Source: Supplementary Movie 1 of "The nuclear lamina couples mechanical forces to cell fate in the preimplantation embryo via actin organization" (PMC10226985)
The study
The authors image mouse and human preimplantation embryos and ask whether actomyosin contractility, the cytoskeleton and the nuclear lamina are connected, and whether this bears on the first choice of cell fate.

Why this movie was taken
Cell shape during cytokinesis depends largely on cortical tension, so dividing blastomeres were filmed live at two stages. The untreated mouse embryos express Utrophin-GFP (greyscale), a marker of F-actin that outlines the cells and allows 3D segmentation. Two embryos are shown side by side: left, labelled "4 to 8 cell"; right, labelled "8 to 16 cell". The movie shows the Utrophin-GFP signal and also segmented cell surfaces coloured by local curvature, with a colour bar running from violet/blue to red (no numbers; red is presumably the high end). The methods give about 2 min between scans for cleavage divisions; no clock or scale bar is visible in the frames seen. Many frames of the file are repeats.

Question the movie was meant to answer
What shapes do blastomeres take as they divide, and how do the two stages compare?

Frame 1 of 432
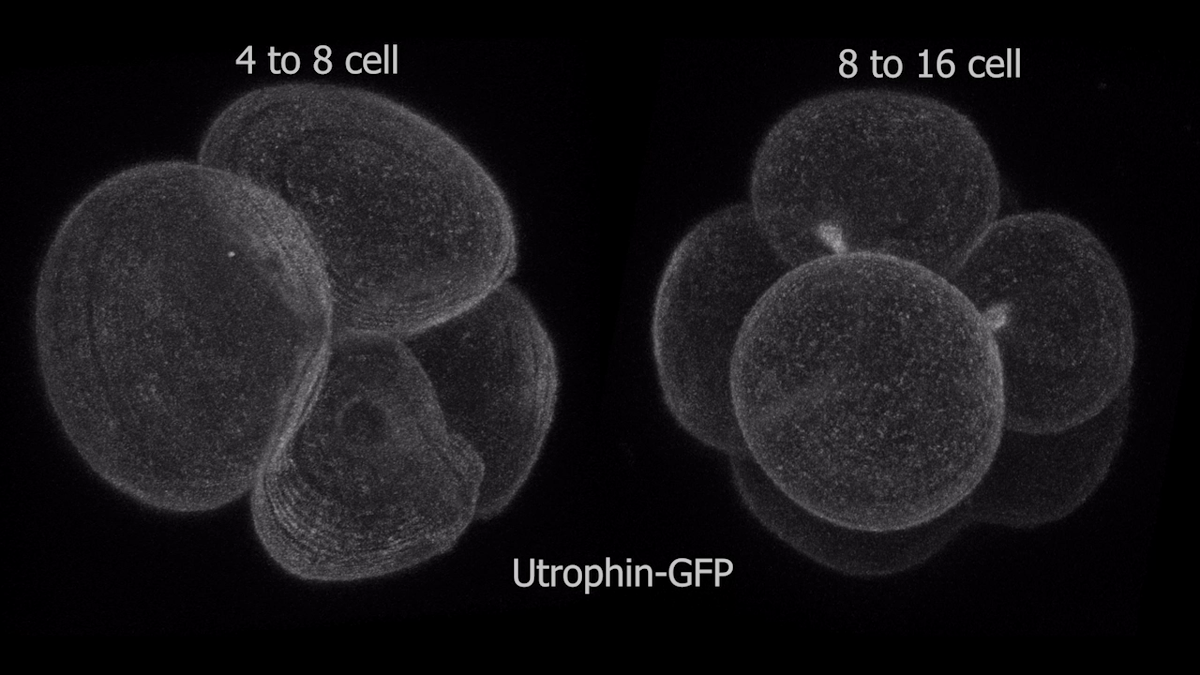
Mouse blastomeres are large cells that cleave without growing, so each division splits existing cytoplasm into smaller daughters. Beneath each plasma membrane lies an actomyosin cortex: actin filaments that myosin II pulls into tension, which tends to round the cell, while adhesion to neighbours flattens it. In cytokinesis a contractile ring tightens at the equator, and tension over the rest of the cortex resists bulging and helps set daughter shape. Utrophin-GFP binds F-actin, so it outlines this cortex but does not report myosin or tension directly. Comparing cleavages at two stages asks whether the cortex shapes dividing cells differently as the embryo approaches its first fate choice.

No cell in view has a clear cleavage furrow yet. In the 4-cell embryo the blastomeres are broad and uneven, one distinctly angular, suggesting a cortex soft enough to be moulded by neighbours; the fine contour lines there are probably optical-section steps, not actin cables. The 8-cell embryo's visible blastomeres are smaller and rounder, with deep clefts between them, so it is not strongly compacted. The nearest is almost spherical, perhaps rounding for mitosis, though its phase is unknown without a DNA marker. Two compact F-actin accumulations beside it may be remnants of earlier cytokinetic bridges, or actin-rich contacts.

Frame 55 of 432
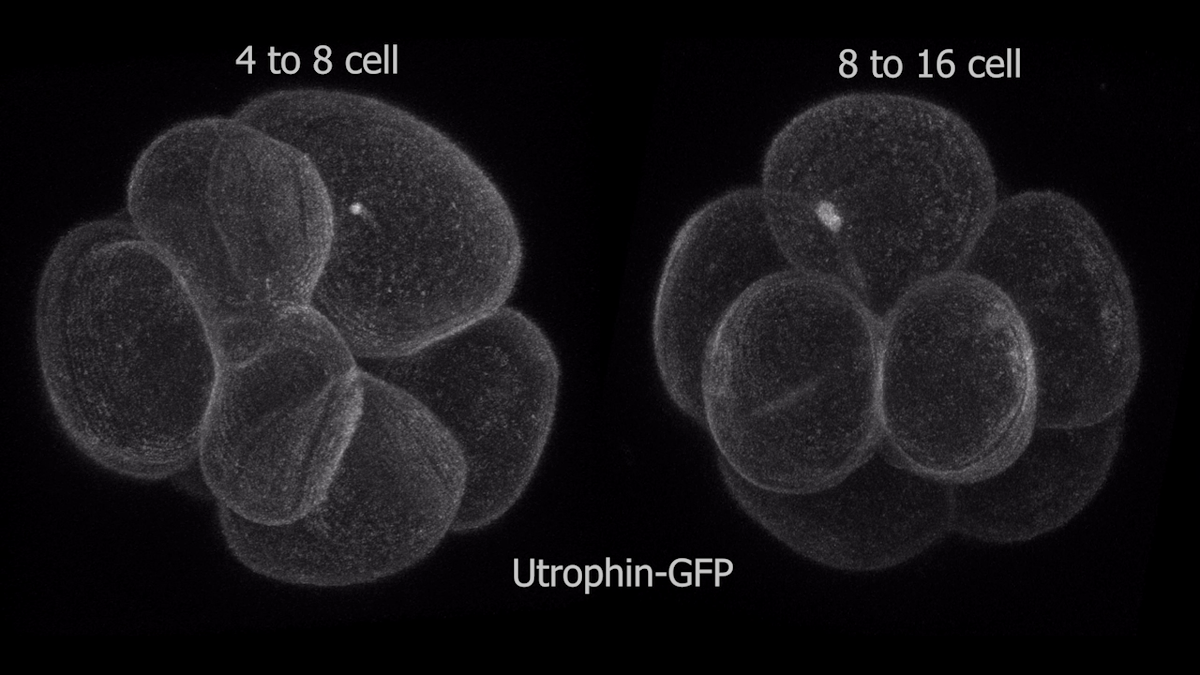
One blastomere divides in each embryo, and the two cortices cope differently. At 8 cells the nearest blastomere stays spherical, then elongates, gathers F-actin along its equator, furrows across its middle and resolves into two smooth, rounded daughters, one slightly larger in projection. This supports the earlier guess of mitotic rounding. Its cortex probably carries tension even enough to resist the pressure a tightening ring drives toward the poles.

At 4 cells the large outer blastomere turns angular while a compact F-actin focus forms on its exposed surface, on the line where the furrow then cuts in. One half becomes a fairly compact oval. The other spreads across its neighbours and begins to cave in at a waist before the halves have clearly parted. A second cytokinesis only minutes into the first is unlikely. F-actin puncta gather at the waist's outer flank, several-fold denser than elsewhere on the cell, so local cortical contraction is a good candidate, although folded membrane would also look bright and a neighbour's rounded end lies close by.

The lower neighbour loses its corners and rounds up without furrowing, so divisions are asynchronous. Lower tension at 4 cells is not shown; pipette measurements found surface tension falling from the zygote to the pre-compaction 8-cell stage (PMC8982894).

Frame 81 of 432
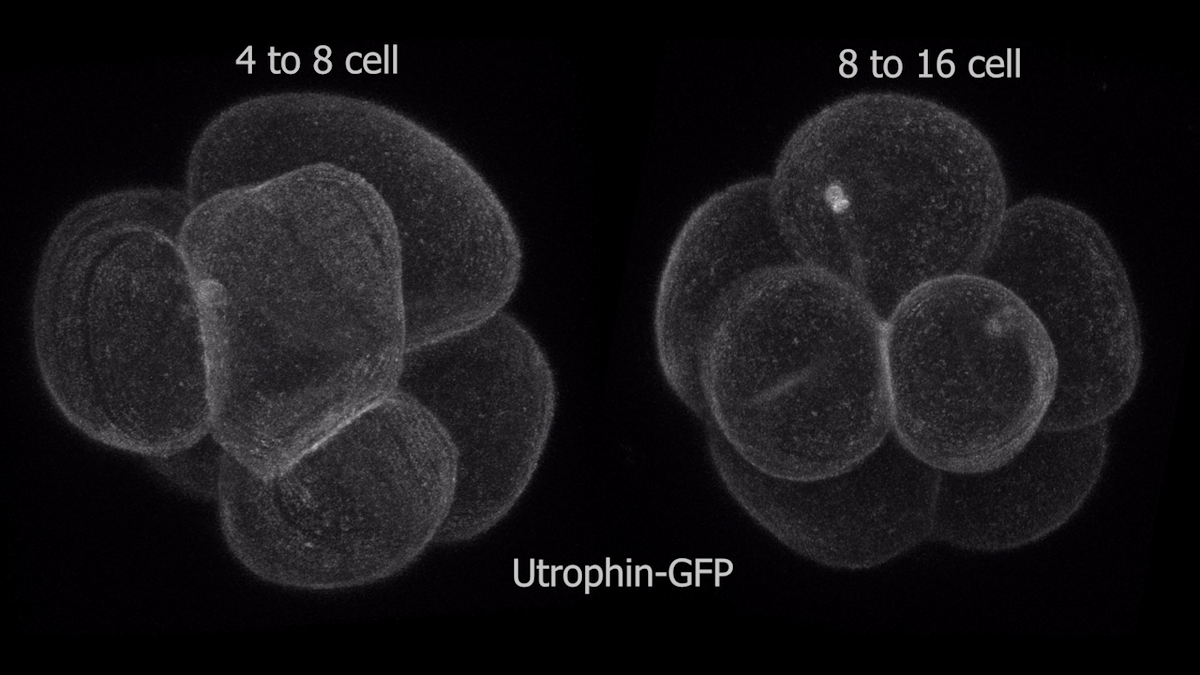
The waisted 4-cell-stage daughter recovers a single body. The constriction persists at first, then opens between one scan and the next, and the cell broadens into a block with flattened sides against its neighbours. A completed second cytokinesis would have left two cells, so this supports the earlier reading of one cell transiently deformed. The F-actin puncta at the waist's flank disappear as it opens, as expected if local cortical contraction had held the waist and its release let cytoplasm flow back between the lobes. Later spreading may reflect adhesion and neighbour pressure. Contraction itself is inferred, because myosin is not shown.

As the waist opens, F-actin becomes concentrated at a spot on the contact with the oval daughter, probably ring or midbody remnant if these are sisters. The single large bright body seen briefly at the waist lay over the upper neighbour one scan earlier and is then lost, so it is probably drifting debris or a cell fragment, not part of the constriction.

In the 8-cell embryo, the new daughters stay rounded, and one becomes more nearly circular, meeting its sister across a narrow, F-actin-bright contact. The contrast therefore extends beyond the furrow into post-division shape recovery, with none of the large-scale distortion seen at the earlier stage.

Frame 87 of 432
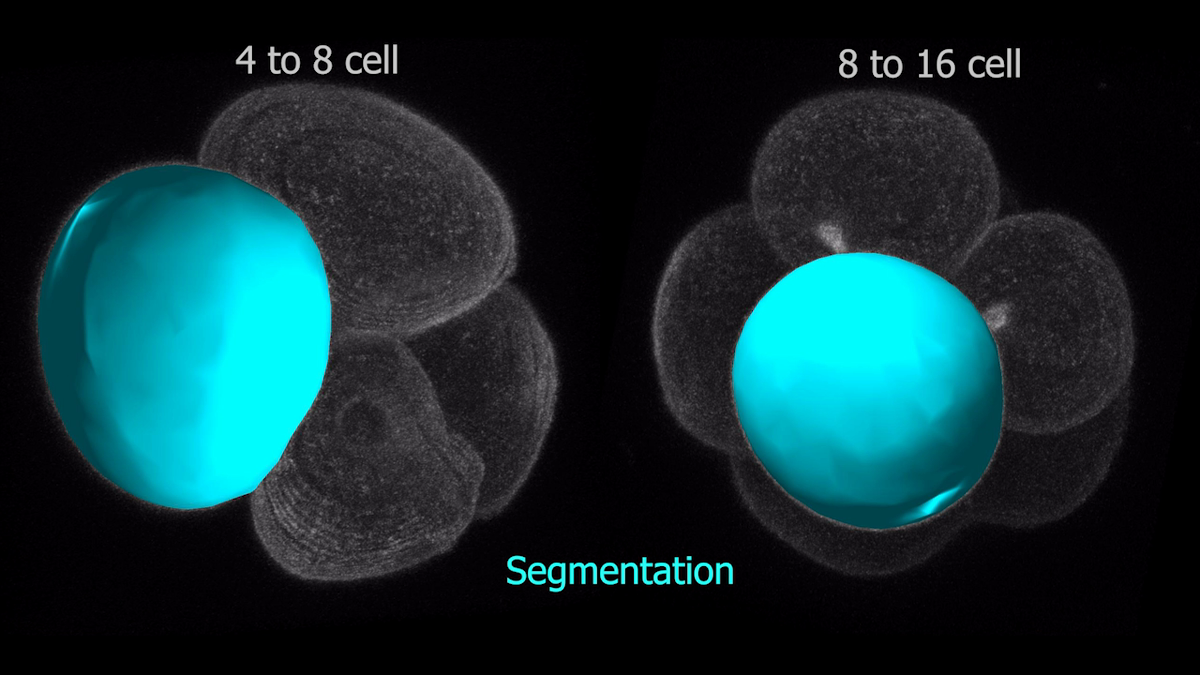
The dividing blastomeres have not fused back together: the sequence has returned to the start of both divisions, this time with the dividing cell segmented from its F-actin outline. Each surface is therefore a mother cell before furrowing. In the 8-cell embryo, the two F-actin accumulations are back beside the undivided blastomere, as at the beginning.

The 4-cell-stage mother is a broad ovoid with flattened facets and blunt corners where it borders its neighbours, whereas the 8-cell-stage mother is nearly spherical. The stages thus differ before any ring constricts. A rounder cell fits a cortex whose tension outweighs adhesion and neighbour pressure, and a faceted one fits a softer cortex. However, the two cells might also be at different points of mitotic rounding, which F-actin alone cannot settle.

Neither surface shows a waist or polar bulge yet, so the later distortion of the 4-cell-stage daughter was not already present in its mother.

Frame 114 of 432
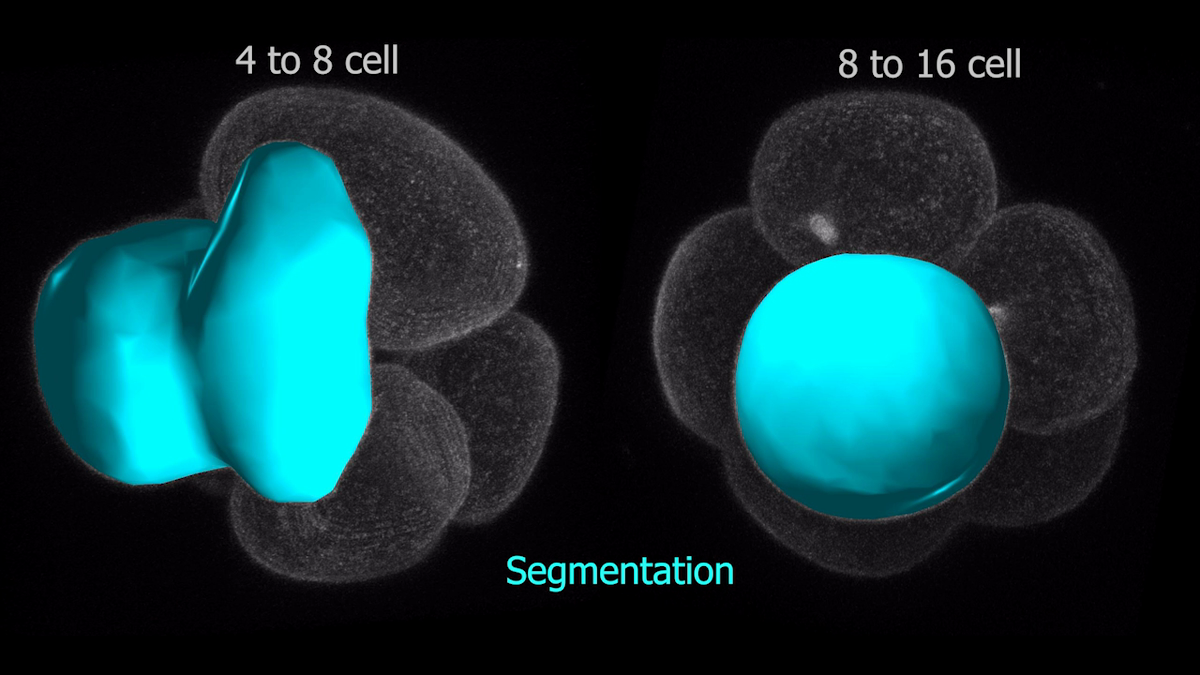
The 4-cell-stage blastomere enters cytokinesis and loses its shape as the ring tightens. It first shortens and becomes blocky, with sharper corners. A groove then forms and deepens within two scans, about 4 min at the stated interval. One half stays compact, while the half nearer its neighbours stretches parallel to the furrow into a tall, faceted body. Ring constriction probably pressurises the cytoplasm, and a cortex with low or uneven tension yields sideways where neighbours block the pole. Asymmetric adhesion could contribute. The segmentation confirms that this distortion belongs to furrowing itself; the surfaces still look continuous, so abscission cannot be judged.

The 8-cell-stage mother stays smooth and nearly spherical, with no furrow, so the two cells are not yet at matched phases. Its persistent roundness fits mitotic rounding, but does not yet test its cortex against a closing ring.

The lower 4-cell-stage neighbour again loses its angular corners and rounds up, possibly approaching mitosis.

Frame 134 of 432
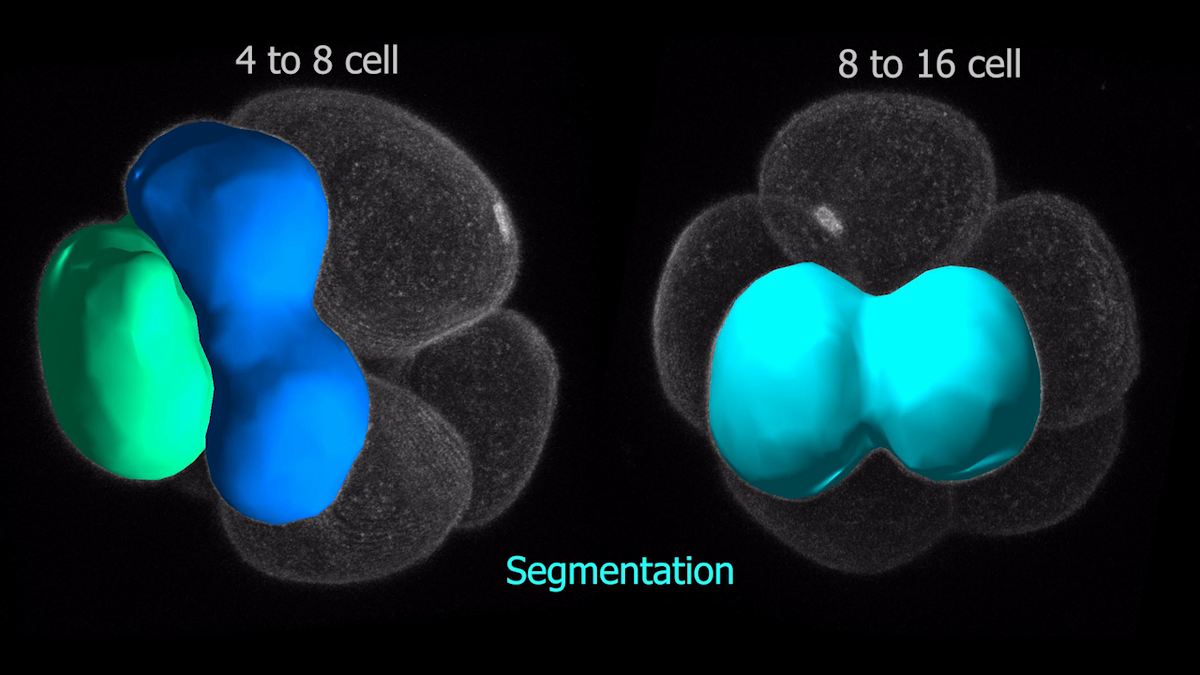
The two divisions now show the contrast under a closing ring. The 8-cell-stage mother elongates, indents on both sides of its equator and deepens into a dumbbell with smooth, rounded halves, one about a tenth larger in projection. Its polar cortex appears to withstand the pressure the ring creates, as expected if tension there is even and sufficient.

The 4-cell-stage half that had stretched along the furrow gains a second constriction, roughly perpendicular to the true furrow, and bulges on either side of it. The dent starts on the flank toward the neighbours while the surfaces are still joined and is deepest when segmentation first assigns the oval and the two-lobed body to two separate cells, which supports reading the latter as one deformed daughter. The groove also crosses the exposed surface, and F-actin puncta marked this flank in the first pass, so local cortical contraction with flow into weaker regions is more likely than neighbour pressure alone. The upper neighbour's rounded end lies beside the dent, so pressure from it cannot be excluded.

A small projection spanning the cleft before separation has no matching strand in the F-actin of the same scan, so it is more likely a segmentation error than an intercellular bridge; abscission itself is not shown.

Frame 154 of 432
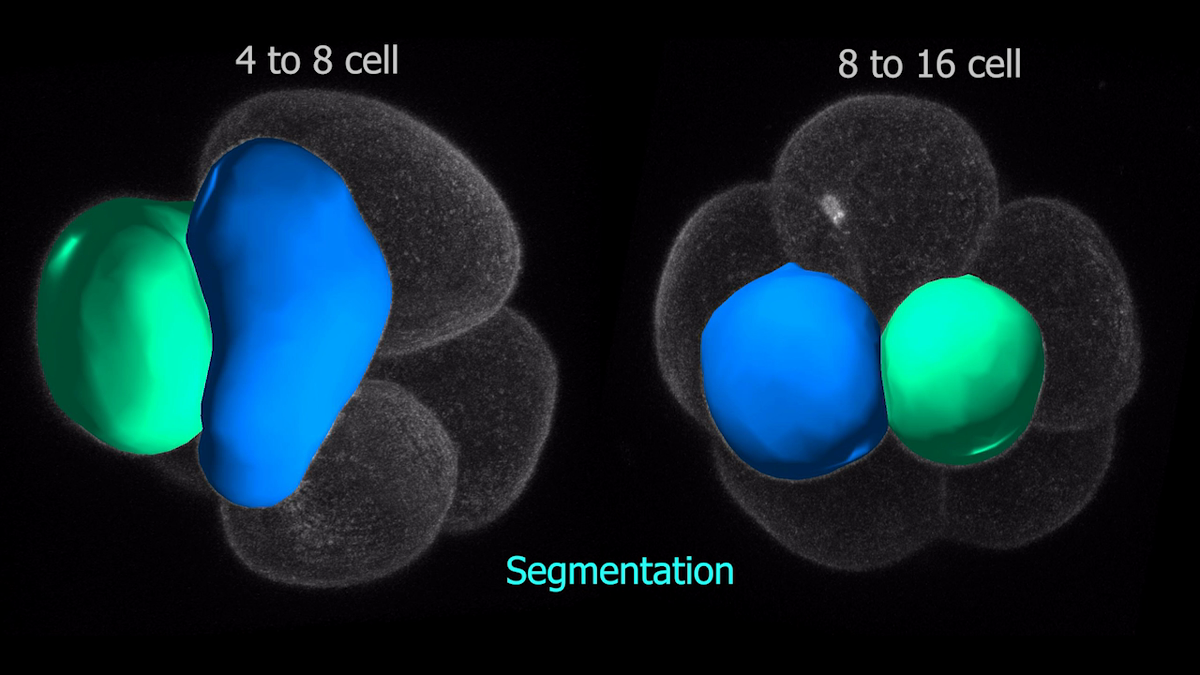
The 4-cell-stage daughter escapes its secondary constriction, while the 8-cell-stage sisters finish separating and round up. The daughter's waist first sharpens into a crease and then eases slightly, so it was probably still contracting rather than being a passive fold. It then opens between one scan and the next, about 2 min at the stated interval, and the flank that was pinched becomes a convex bulge facing the neighbours. A sudden fall in local contractility, with cytoplasm flowing between lobes as pressure evens out, would explain this. This is the recovery seen earlier in raw F-actin, but the segmentation follows it as one continuous cell, strengthening the case against a second cytokinesis. The cell stays about twice as long as wide and curves around its oval sister, so rounding tension has not won.

The 8-cell-stage halves are now assigned to two cells. They begin slightly elongated along their contact and become rounder without a secondary waist, which fits an evenly tense cortex, though tension is still inferred. Small points appear at the edge of one daughter's contact and vanish by the next scan, when each daughter instead carries a point on its face toward the upper neighbour. The F-actin outlines there are smoothly rounded in the first pass, so these points are probably segmentation errors.

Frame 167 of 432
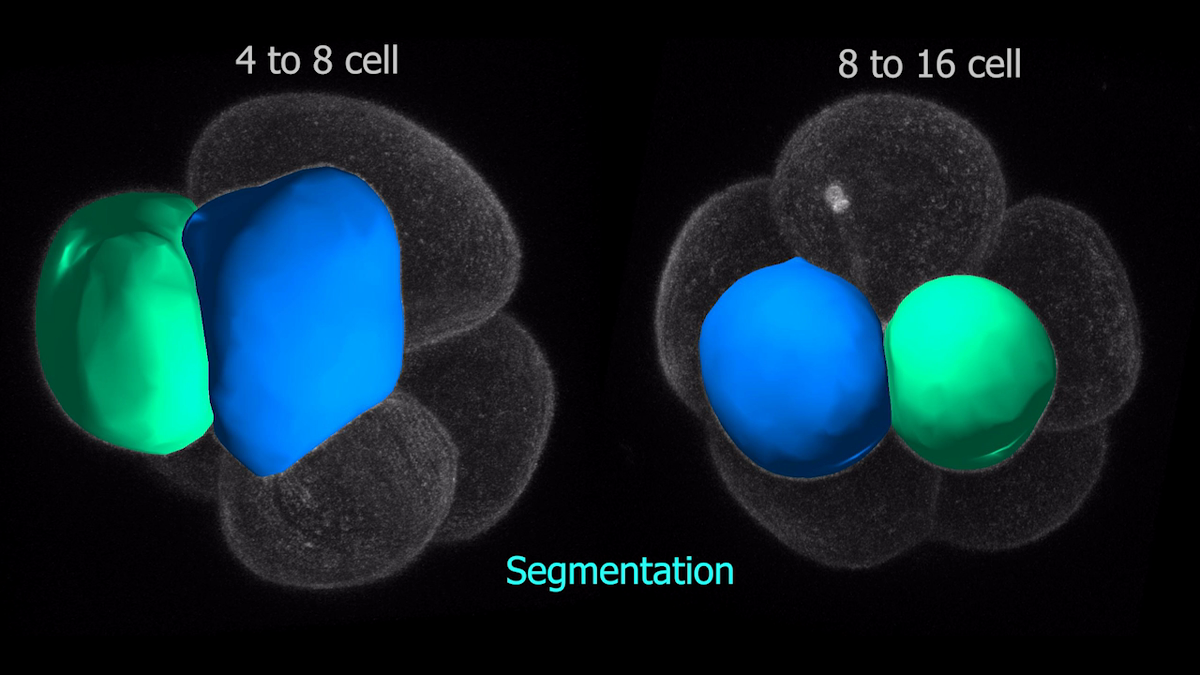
The 4-cell-stage daughter is restoring a compact body, but as a faceted block rather than a sphere. Its ends draw in while its middle broadens away from its sister, gradually at first and then in a larger step at the end, taking it from about twice as long as wide to 1.4 times. This suggests that residual cortical tension shortens the cell, with cytoplasm moving into the once-pinched middle. Its boundary with the oval sister straightens, as expected if pressures in the two cells are evening out. The lower end tapers into the wedge between sister and neighbour, and the far flank flattens, so adhesion and crowding probably still outweigh rounding tension. No secondary waist returns, and the oval sister changes little.

The 8-cell-stage daughters stay rounded and slightly flattened along their contact. One loses its small point while the other's persists toward the upper neighbour. A neighbour's membrane meets that daughter's outline close to this place, but the daughter's own F-actin contour was smooth here, so a segmentation error is likelier than an attachment.

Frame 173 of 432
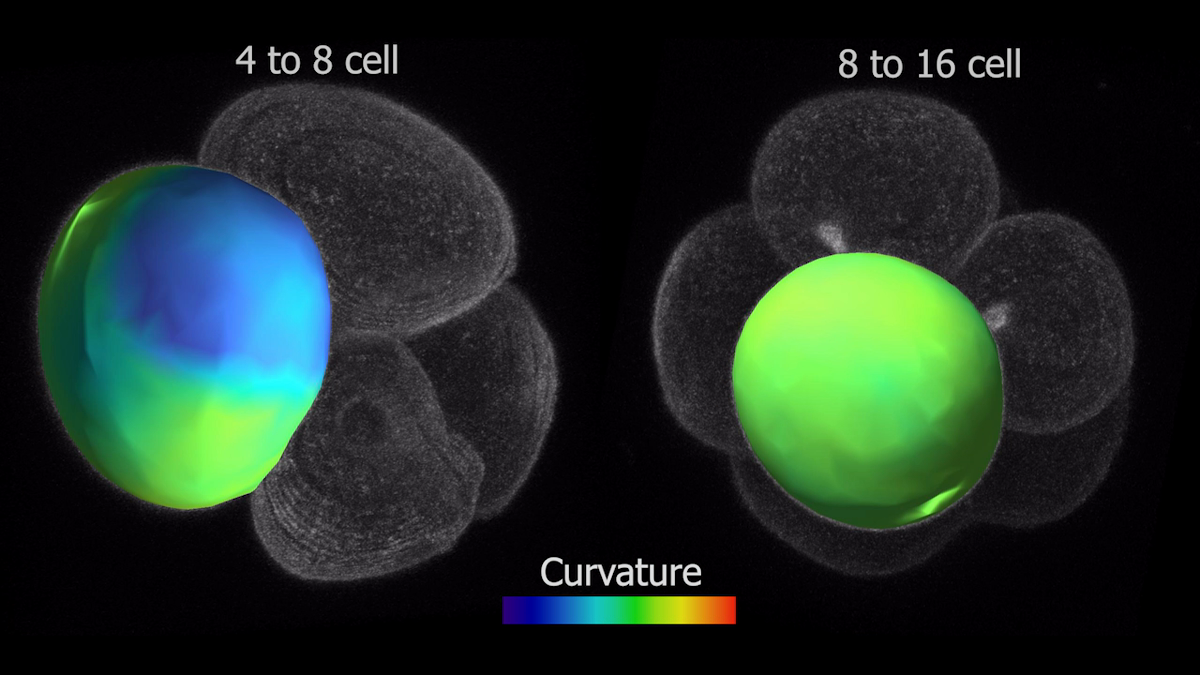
The daughters have not re-fused: the sequence has returned to both mothers before cleavage, with the lower 4-cell-stage neighbour angular again and the 8-cell embryo's two F-actin accumulations back beside its mother. Until that restart, the daughters held their shapes.

Curvature is now mapped onto the mothers. The 8-cell-stage mother is almost uniform across its visible surface, which within one cell, where cytoplasmic pressure is roughly even, fits evenly distributed cortical tension. The 4-cell-stage mother has a broad low-curvature region over its upper face, giving way quite sharply to higher values at the lower end. That boundary follows no edge of the cell: the same surface, seen earlier without the map, is smoothly convex there and its outline is rounded. The patch therefore may come from the mapping and should not yet be read as locally higher tension or pressing neighbours.

Evenness is a safer comparison than average curvature, which also depends on cell size on an unnumbered scale. Neither mother has furrowed, and mitotic phase is still unmatched.

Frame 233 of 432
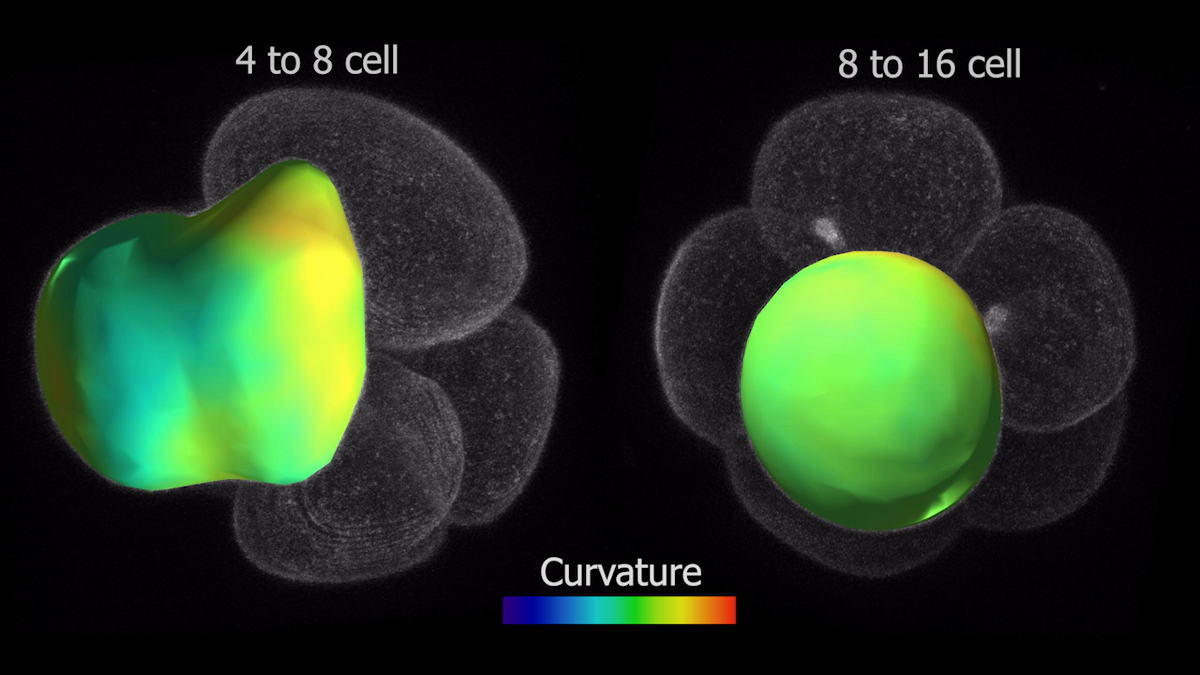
The 4-cell-stage mother begins cytokinesis with its asymmetry already visible in curvature. Before any groove forms, the flank toward its neighbours is more sharply curved than the opposite half. As the cell becomes blocky and the furrow indents both ends, that flank flattens along the furrow axis and draws out into a peak, where curvature is highest. Ring-driven pressure probably deforms this half because its cortex resists unevenly. The early bias suggests that uneven tension or adhesion precedes ring closure, though neighbour contact could also produce it.

The 8-cell-stage mother remains round and unfurrowed, so the phases are still unmatched. Its curvature varies only about a third as much as the 4-cell-stage mother's before the groove, and less than that once the groove forms.

The sharply bounded low-curvature region on the 4-cell-stage mother vanishes in one step with little shape change, and a similar patch covers the round 8-cell-stage mother for one step, so both are probably surface-mapping artefacts. The stage difference rests better on the outlines and on curvature changes that accompany real deformation.

